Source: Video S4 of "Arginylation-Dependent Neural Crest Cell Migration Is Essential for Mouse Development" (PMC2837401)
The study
The authors delete the arginyltransferase gene Ate1, whose enzyme adds arginine to proteins, in the mouse neural crest lineage. They examine the resulting mice and embryos, and study the motility and adhesion of Ate1 knockout cells in culture.

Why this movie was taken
It is the knockout half of a scratch wound assay; a separate movie shows wild-type cells. The cells are fibroblasts from the back portion of E12.5 Ate1 knockout mouse embryos, immortalized by continuous passaging and used as a culture model for migrating neural crest cells. They were grown to a confluent monolayer and part of it was scraped off. Single panel, greyscale, apparently phase contrast, with no fluorescent marker mentioned; the monolayer is at the bottom and the cleared wound above. The methods give 2 min between images and 10–15 h of observation; 379 frames would be about 12.6 h if every image was kept. No clock or scale bar is visible.

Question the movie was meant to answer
How do Ate1 knockout cells at the edge of a scratched monolayer behave over many hours, and how far and how fast, if at all, does the edge move?

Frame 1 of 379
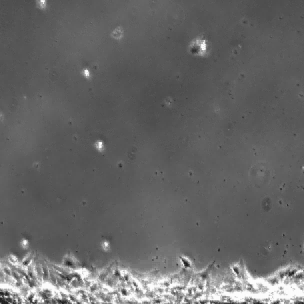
These are embryonic mouse fibroblasts lacking Ate1, so they cannot add arginine to proteins after translation. In a confluent sheet, neighbours restrain one another's protrusions. Scraping some away gives the survivors a free edge, and fibroblasts normally respond by polarizing toward the gap: Arp2/3-driven actin assembly pushes out lamellipodia, integrin adhesions grip the substrate, and myosin II pulls the cell body and rear forward. Fibroblasts hold each other more loosely than epithelial cells, so single cells may also break away. Beta-actin is a known arginylation target, and other work links its loss to weak lamellae, so the test is whether protrusion, adhesion and retraction still add up to net advance.

The sheet now looks recently wounded and has barely begun to respond. Its margin is ragged, and the cells behind it are so crowded, perhaps heaped up by the scrape, that phase halos hide their borders. A few edge cells already point short, tapered processes into the gap; these could be early protrusions or stretched remnants of torn contacts, and only later frames can separate the two. No spread cells occupy the wound. The compact, refractile bodies there are probably detached or dying cells and debris, so any cells that fill it should come mainly from this edge.

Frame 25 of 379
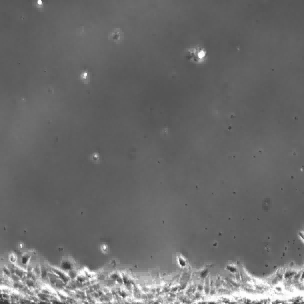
Over roughly 48 min, if every image was kept, the edge cells have been reshaping but have hardly advanced. The margin keeps nearly its original outline, and the dark cell standing proud of it has stayed almost in place. A nearby edge cell swings within the first 20 min or so from pointing into the gap to lying more along the margin, then holds that posture. Its neighbour's tapered process shortens a little but is still present at the end. A torn contact would probably recoil fully within minutes under myosin tension, so this one is more likely held by adhesions, although it is not pulling the cell forward.

Cell outlines within the sheet are easier to see, probably because heaped cells are relaxing and respreading, although a focus change could contribute. At one border of the view, an elongated, halo-rimmed body now lies ahead of the sheet; it may be an early breakaway fibroblast, but its origin is out of sight. Wild-type fibroblasts also need time to polarize after scraping, so this slow start cannot yet be blamed on losing Ate1.

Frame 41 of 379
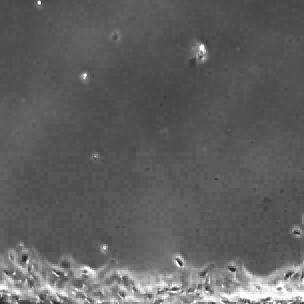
The knockout sheet is still remodelling without clear net advance about 80 min in, if every image was kept: its margin keeps the same bulges and recesses, including the deep notch. The cell standing proud of it has shifted only slightly sideways, staying narrow and halo-rimmed, so it is probably thick and poorly spread, with no broad lamella visible to pull it outward.

The clearest movement comes from the isolated cell ahead of the sheet. It slid farther into view, mostly parallel to the margin, then slowed and became compact. This supports the idea that it is a motile cell, and its shortening probably reflects actomyosin pulling in its rear or an elongated process. Its origin remains unseen, and its path does not yet show directed migration into the wound.

Out in the gap, the refractile cluster abruptly changed shape but stayed in place, more like a loosely tethered clump turning than a spreading cell, though partial attachment is possible.

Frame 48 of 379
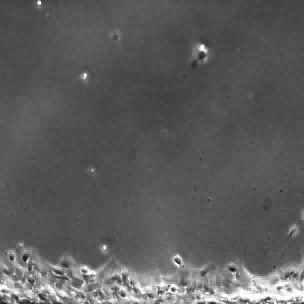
The knockout edge cells are still changing shape without carrying the sheet forward. Over about 14 min, if every image was kept, the margin keeps its outline. The cell standing proud of it becomes somewhat rounder but stays in place, so its contractile cortex is probably reshaping it without enough protrusion and grip to move it. A tapered process beside the deep notch looks sharper, though it is not clearly longer.

The isolated cell re-elongates within a few minutes of its compact phase, sending a narrow process obliquely back toward the sheet and keeping it while its body shifts only slightly. This fits actin-driven extension that has not yet been turned into travel. The process looks longer or shorter from image to image, but image detail varies in step, so a contraction cannot be read from it. Another cell may be entering just beyond it, but is mostly out of view.

A tiny refractile body in the gap drifts toward the sheet without visibly spreading, probably loose debris, so its motion is not evidence of migration.

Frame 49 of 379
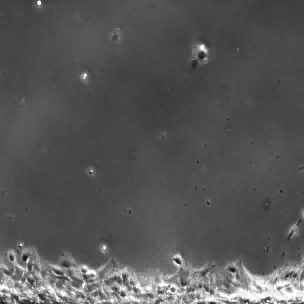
The knockout sheet has not measurably moved in this one-image step (about 2 min if every image was kept), and its edge cells hold the same positions. Fine structure sharpens at once in cells and inert specks alike, so this is a gain in image detail, not a burst of protrusion.

The clearer view shows that several edge cells do carry thin, low-contrast margins and fine tapered processes, so actin-driven spreading is probably not abolished, although it has not yet moved the sheet. The cell standing proud of the margin appears joined to it by a narrow strand, perhaps a tether limiting its escape.

The isolated cell shows slender processes at both ends, one reaching toward its neighbour at the edge of view. Its body is therefore stretched between two protrusions rather than led by a single front.

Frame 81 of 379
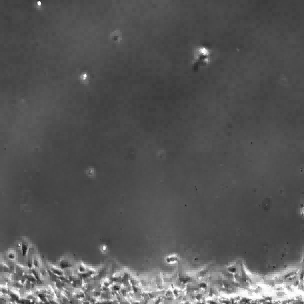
The knockout sheet now makes its first clear advance, but only locally. Over about 64 min, if every image was kept, the cells of one lobe at the far end of the margin push a thin, pointed front into the gap. The dark cell body follows it past a speck that stays put, so protrusion, grip and body traction can work together without Ate1. Most of the margin, including the deep notch and its tapered neighbour, barely moves, so this is not coordinated sheet migration.

The cell standing proud of the edge swings to lie along the margin and shifts slightly sideways, still compact and poorly spread. Its strand is no longer distinct, but it has not broken away into the wound.

The isolated cell loses its slender processes and rounds up within about 10 min, then slips slowly away from the sheet along the border until only its haloed rim remains in view. Actomyosin contraction with weakened adhesion would explain this, although rounding before division is possible. Beneath it, a new edge projection enters at the border of the view; its origin is hidden.

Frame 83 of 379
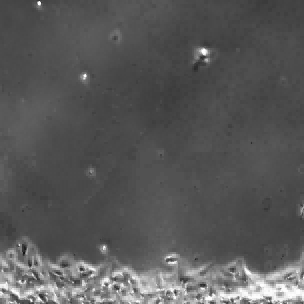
The knockout sheet has not measurably moved over this short interval, about 4 min if every image was kept. The lobe that advanced earlier keeps its pointed front in place, the deep notch is unchanged, and the compact cell lying along the margin is still poorly spread. At ordinary fibroblast crawling speeds little displacement is expected in so short a time, so this neither strengthens nor weakens the case for a migration defect.

A large, blurred body appears over the wound in one image and is gone in the next, far too fast for a crawling cell. It is probably floating material, perhaps a clump of detached cells or debris, carried through the medium above the focal plane. The small bodies beneath it hold their positions, so they are probably resting on or stuck to the substrate, although none is spreading. Fainter detail in some edge cells afterwards is probably image degradation rather than retraction.

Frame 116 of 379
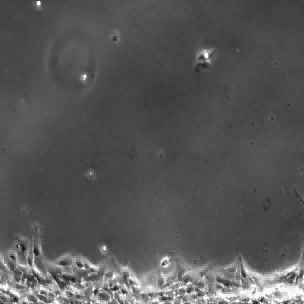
The knockout sheet keeps advancing only where individual cells push out, and the lead within the far lobe has now changed hands. Over about 66 min, if every image was kept, the lobe's earlier front cell stalls with its dark body almost fixed. A neighbour just behind first spreads a pale, thin shoulder beside it, then narrows this into a long process reaching well past it. The neighbour's dark body follows, so the process is probably gripping the substrate while actomyosin draws the body forward. Protrusion persists here for tens of minutes without Ate1, but the front is narrow rather than a broad lamella.

At the border, the rounded isolated cell's bright rim gives way to a dark, slender process pointing obliquely away from the sheet. It is probably the same cell respreading, so its rounding looks reversible; no division is seen. The adjacent lobe bulges only slightly, and the deep notch persists. Beside it, the tapered cell stands more upright with little gain. The compact cell rounds, turns and shifts slightly along the margin without spreading, so it probably still lacks productive adhesion. Coordinated advance of the whole edge is still absent.

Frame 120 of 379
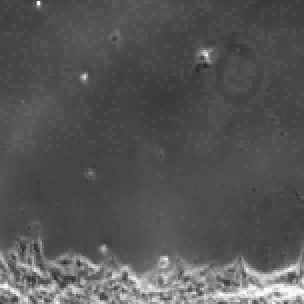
The knockout sheet makes no measurable advance over about 8 min, if every image was kept. In the far lobe, the new leader keeps its long process extended, with the tip and the dark body behind it almost in place. The process is therefore not collapsing, which fits adhesions that hold at least for minutes, though a pause this short says little about the cell's average speed. The deep notch and the upright tapered cell are also unchanged.

The compact cell is the most active: its outline turns from oval to rounder within a few minutes, while its body barely shifts. Its actomyosin cortex is probably still contracting, so the cell looks alive but poorly anchored rather than inert; rolling on a loose attachment could look similar. It shows no sign of dividing.

The fainter cell borders and dulled halos at the end reflect lost image detail, not retraction or death, because stationary debris fades in the same way.

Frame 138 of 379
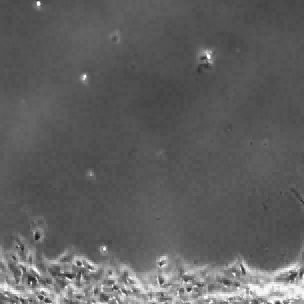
The leader cell of the far lobe releases its rear and draws its body into the wound, the clearest sign yet of a full crawling step without Ate1. For most of the roughly 36 min, if every image was kept, it stays stretched, with its pale front creeping only slightly. Within the last 6 min or so, its long trailing body collapses into a compact, dark, haloed mass just behind the front, and no clear link to the sheet remains. The front does not snap back, so its adhesions probably held while rear adhesions gave way under myosin-driven tension. Rounding before division is an alternative, and a faint tether could be missed.

The neighbouring lobe, smooth earlier, raises a small pale point and keeps it, probably a new actin-driven protrusion. The compact cell turns and lengthens without travelling, and the deep notch persists. The gain therefore still belongs to single cells, not the whole edge.

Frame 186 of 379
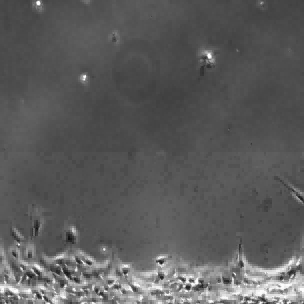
Without Ate1, a second fibroblast now crawls out of the sheet. Over about 96 min, if every image was kept, the small point on the neighbouring lobe grows as a dark cell body rises into it. The cell stretches, its rear narrows, and by roughly two-thirds through it sits ahead of the margin. It then slows and becomes compact. This coincides with a drifting speck reaching its front and staying there, perhaps debris held by the cell surface; whether contact caused the stall is uncertain.

The earlier leader re-elongates without visibly dividing, so its compaction was probably rear retraction. It spreads a pale fan forward, so a fairly broad lamella is possible without arginylation, yet its body gains little. An elongated cell moves out behind it. At the border of the view, the cell with the slender oblique process extends it steadily, and its spindle-shaped body begins to slide in behind. Late on, the tapered cell beside the deep notch sends out a long, thin process while its body stays back. The compact margin cell and the notch hardly move, so cells are escaping individually rather than the sheet closing.

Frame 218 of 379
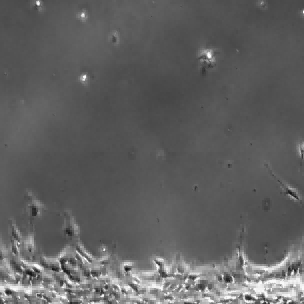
Without Ate1, the cells already outside the sheet keep crawling while most of the margin stays put. Over about 64 min, if every image was kept, the leader's stalled body moves forward again, leaving a thin tail behind its pale, tapered front. The lamella it spread earlier therefore probably gripped well enough for actomyosin to pull against.

The second escapee recovers from its compact phase by spreading a pale front into the gap, although its body gains little. Its stall was thus a reversible pause, not a loss of motility, and an elongated cell now lies just behind it.

The spindle-shaped cell at the border slides fully into view along its long axis behind its fine leading process, heading obliquely away from the sheet. It is probably the isolated cell returning, since a cell has stayed at that border throughout, though its hidden part leaves this unproven.

The tapered cell beside the notch extends its process slowly, but its body stays anchored: protrusion here has not yet become translocation. The compact margin cell lengthens toward the sheet without advancing, and the notch persists.

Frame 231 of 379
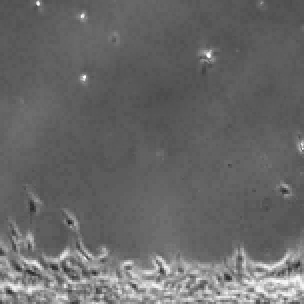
Without Ate1, the second escapee now turns its earlier spreading into travel. Over about 26 min, if every image was kept, its dark body moves up into the pale front while the front's tip hardly advances, with most of the gain in the last 8 min or so. The lamella therefore probably held its adhesions while myosin drew the body forward. The elongated cell behind stretches into a thin, curved strand reaching toward its rear, though whether the two are attached is unclear.

The leader narrows its front to a longer point and creeps forward slightly, still trailing a thin tail. The spindle-shaped cell slides a little along its long axis, toward its leading process.

The tapered cell's long process and the spindle cell's process both grow faint and are lost by the end. Inert specks nearby fade with them, so this is lost image detail and cannot be read as retraction; the tapered cell's body stays put. The rest of the margin holds.

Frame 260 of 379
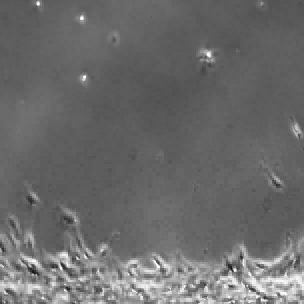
Without Ate1, the spindle-shaped cell turns a lasting protrusion into travel. Its oblique process is visible again early in this interval (about 58 min, if every image was kept), supporting the view that its earlier disappearance was lost image detail. The body first stays behind, then lengthens and slides into the process while the tip gains little, so adhesions along the process probably held as actomyosin pulled. Another elongated, halo-rimmed cell at the border comes further into view, moving obliquely away from the sheet quickly at first, then slowly; its origin is hidden.

The leader's body also creeps into its nearly fixed front. The second escapee broadens with little gain, and a second slender strand appears beside the one behind it, suggesting that another cell is following.

At the deep notch, the tapered cell still carries its long process when detail is good, so the protrusion is held while the body stays back. A neighbour rises alongside it, and the opposite shoulder raises fine points. Edge activity is therefore spreading, but the notch stays open and the compact margin cell holds its place.

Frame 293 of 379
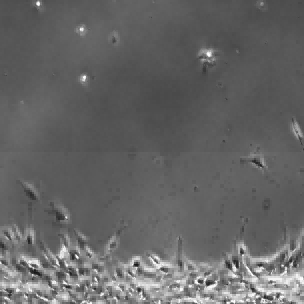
Without Ate1, more edge fibroblasts now send out narrow processes, while free cells continue to crawl. Over about 66 min, if every image was kept, a rounded cell beside the second escapee's lobe keeps a fine process pointed into the gap, then lengthens its body into it in the last 20 min or so. This suggests that the process gripped before actomyosin pulled. On the quiet central margin another cell grows a thin, straight spike, and the tapered cell by the notch lengthens and bends its lasting process slightly. Both bodies stay back, so protrusion outpaces translocation.

The leader and second escapee creep forward. A gap opens behind the second escapee as the strand there shortens into a thicker, pointed cell, which fits a separate follower losing contact or pulling in its front.

The spindle-shaped cell first slides along its old process, then extends a new front sideways and becomes triangular, trailing a thin tail. It can therefore repolarize, though its path is not strictly into the wound. The compact cell and most of the margin hold.

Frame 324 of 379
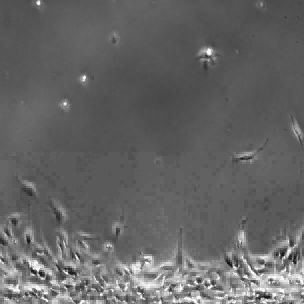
Without Ate1, a third fibroblast breaks free of the margin, again by long stretching followed by abrupt rear release. Over about 62 min, if every image was kept, the cell beside the second escapee's lobe stays drawn out between a gripping front and an anchored tail. Its front briefly forks, and one branch then disappears, probably as competing protrusions are resolved. In the last 10 min or so its body shortens and jumps forward, leaving a small bright body behind, perhaps debris or a shed tail remnant. About halfway through, a cell in the far lobe, behind the leader, does much the same: its body springs forward past a fixed speck within about 10 min, rounds up, then flattens a pale front. Slow rear detachment may therefore limit speed.

The tapered cell by the notch finally moves its body up into its process, whose tip hardly advances, so that protrusion can support traction. The central spike lengthens slightly without its cell following.

The triangular cell loses its old tail and becomes a curved spindle. Its body moves mostly parallel to the margin, trailing a long process: motile but poorly aligned with the wound. The leader and second escapee gain little, and most of the margin still holds.

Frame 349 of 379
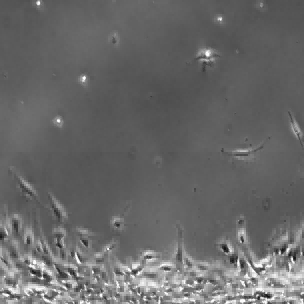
Without Ate1, another fibroblast is working its way out beside the deep notch while the free cells reshape more than they travel. Over about 50 min, if every image was kept, the dark body of the tapered cell's neighbour rises from the shoulder until it stands clear of the crowd. The tapered cell itself hardly advances, so its traction step has paused. The central spike gains slightly at its tip, with no clear translocation behind it.

The third escapee creeps forward, then rounds up while keeping a fine oblique process. Its release was therefore not followed by broad spreading, probably because contraction still outweighs adhesion.

The curved spindle grows a second long process late on, opposite the first, while its body shifts little. Opposing fronts probably pull against each other, wasting traction. The leader lengthens into a thin spindle, its tip gaining more than its body; the second escapee stays nearly still.

Detail sharpens midway, so finer edge outlines are not all new protrusions. The margin still sheds individuals without advancing together.

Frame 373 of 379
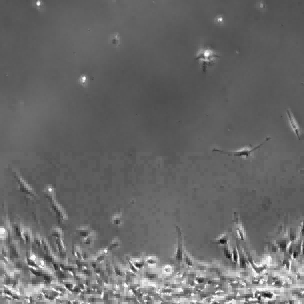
Without Ate1, the free fibroblasts mostly hold their ground, while edge cells beside the notch keep pushing out. Over about 48 min, if every image was kept, the curved spindle lengthens its process parallel to the margin but keeps the opposite one. Its body thickens and shifts little, so it is probably held taut between two gripping ends with no dominant front.

Beside the notch, the tapered cell draws its blunt tip into a pointed process as its body rises slightly, so its traction has resumed. The raised neighbour climbs a little further, then extends a short process sideways along the margin, away from the notch, so its front is not aimed into the wound. The central spike gains nothing, and the leader and second escapee barely move. A drifting speck reaches the second escapee's tip, probably debris rather than a cell product. The third escapee stays rounded; its process fades as image detail drops.

Several margin cells become round and bright late on, which fits mitotic rounding or loosened adhesion; no division is clearly resolved. After roughly 12 h the wound remains largely open, with advance limited to scattered individuals. Whether that is a defect needs the wild-type movie.

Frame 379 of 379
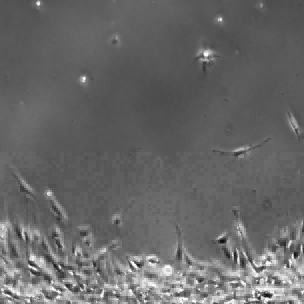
Without Ate1, the fibroblasts end the movie still remodelling but making almost no headway. Over the last 12 min or so, if every image was kept, the curved spindle flattens and lengthens its thick body along its axis while both tips stay nearly fixed. This fits a cell held in tension between two gripping ends, its contents redistributing without travel.

The bright speck at the second escapee's tip slips slightly back toward the body. Retrograde actin flow could carry attached debris this way, but slight tip retraction would look the same. The third escapee stays round and keeps its oblique process. Beside the notch, the tapered cell's tip gains slightly, while its raised neighbour keeps its sideways process; the spike holds. One rounded margin cell stays round, with no division resolved.

After about 12.6 h, these cells can protrude, grip, contract and release, but only scattered individuals advance and the wound stays largely open. Linking that to lost arginylation requires comparison with wild-type cells.

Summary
In a confluent sheet, neighbours restrain one another. Wounding gives edge fibroblasts free space, which normally triggers actin-driven protrusion, integrin adhesion and myosin-driven traction. Times assume that every image was kept at 2 min intervals. For the first 2 h or so, the Ate1 knockout edge remodelled in place. By about 2.7 h one lobe had pushed forward, and at about 4.6 h its leader pulled its body free. A second cell left by about 6 h and a third by about 10.8 h, while spindle-shaped cells of unseen origin entered ahead of the sheet. Movement was stepwise: a process extended and held, the body moved into it, and the rear shortened or released. Long pauses separated the steps. From about 8.5 h more edge cells sent out narrow processes, often without their bodies following. At 12.6 h the margin had advanced modestly toward both sides and hardly at all in its centre, and the visible wound remained mostly open.

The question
Knockout edge cells keep protruding and can crawl, but they advance unevenly and mostly as individuals. From frame 1 to 379 the area held by the sheet and its attached cells grows only from about 17% to 25–27% of the view. The centre gains about a twentieth of the view's height, one flank about a tenth, and the far lobe about a seventh including its escaping cells. The leader's tip ends about a quarter to a third of the view's height beyond its starting margin. From frame 138 to 379, about 8 h, its body covers roughly a sixth of that height, little more than its final length. The paper's wild-type movie, also 379 images and described as about 12 h, starts with a similar share of its view covered. Its broad, closely packed front fills about two-thirds by frame 293 and nearly all by the end. If magnification and interval match, the knockout edge is several times slower. That supports a migration defect, but it rests on one movie per genotype, and absolute speed needs a scale.

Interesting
First, two escaping cells stretched for a long time and then shortened abruptly (by frames 138 and 324), and a far-lobe cell sprang forward similarly near frame 310. Rear adhesion release may limit their speed. I am fairly confident of the pattern, less of the cause. Imaging paxillin and myosin II while altering ROCK or calpain, in knockout, rescued and wild-type cells, would test it.

Second, one free cell changed from triangular (frame 293) to a curved spindle with two opposing processes (frame 379), lying mostly parallel to the margin. It may lack one dominant front. The shape is clear, but it is a single cell. Rac or PI3K reporters and traction-force maps, with many cells tracked in both genotypes, would show whether polarity is unstable.

Third, the refractile cluster in the gap shifted and turned within the first 75 min or so, then stayed nearly in place, and its compact outline came to show thin arms (frames 293 and 379). It could be surviving cells that attach but spread poorly, or merely debris becoming better resolved. My confidence is low. A viability dye, an actin label and focal stacks would decide, and replating assays would test spreading directly.

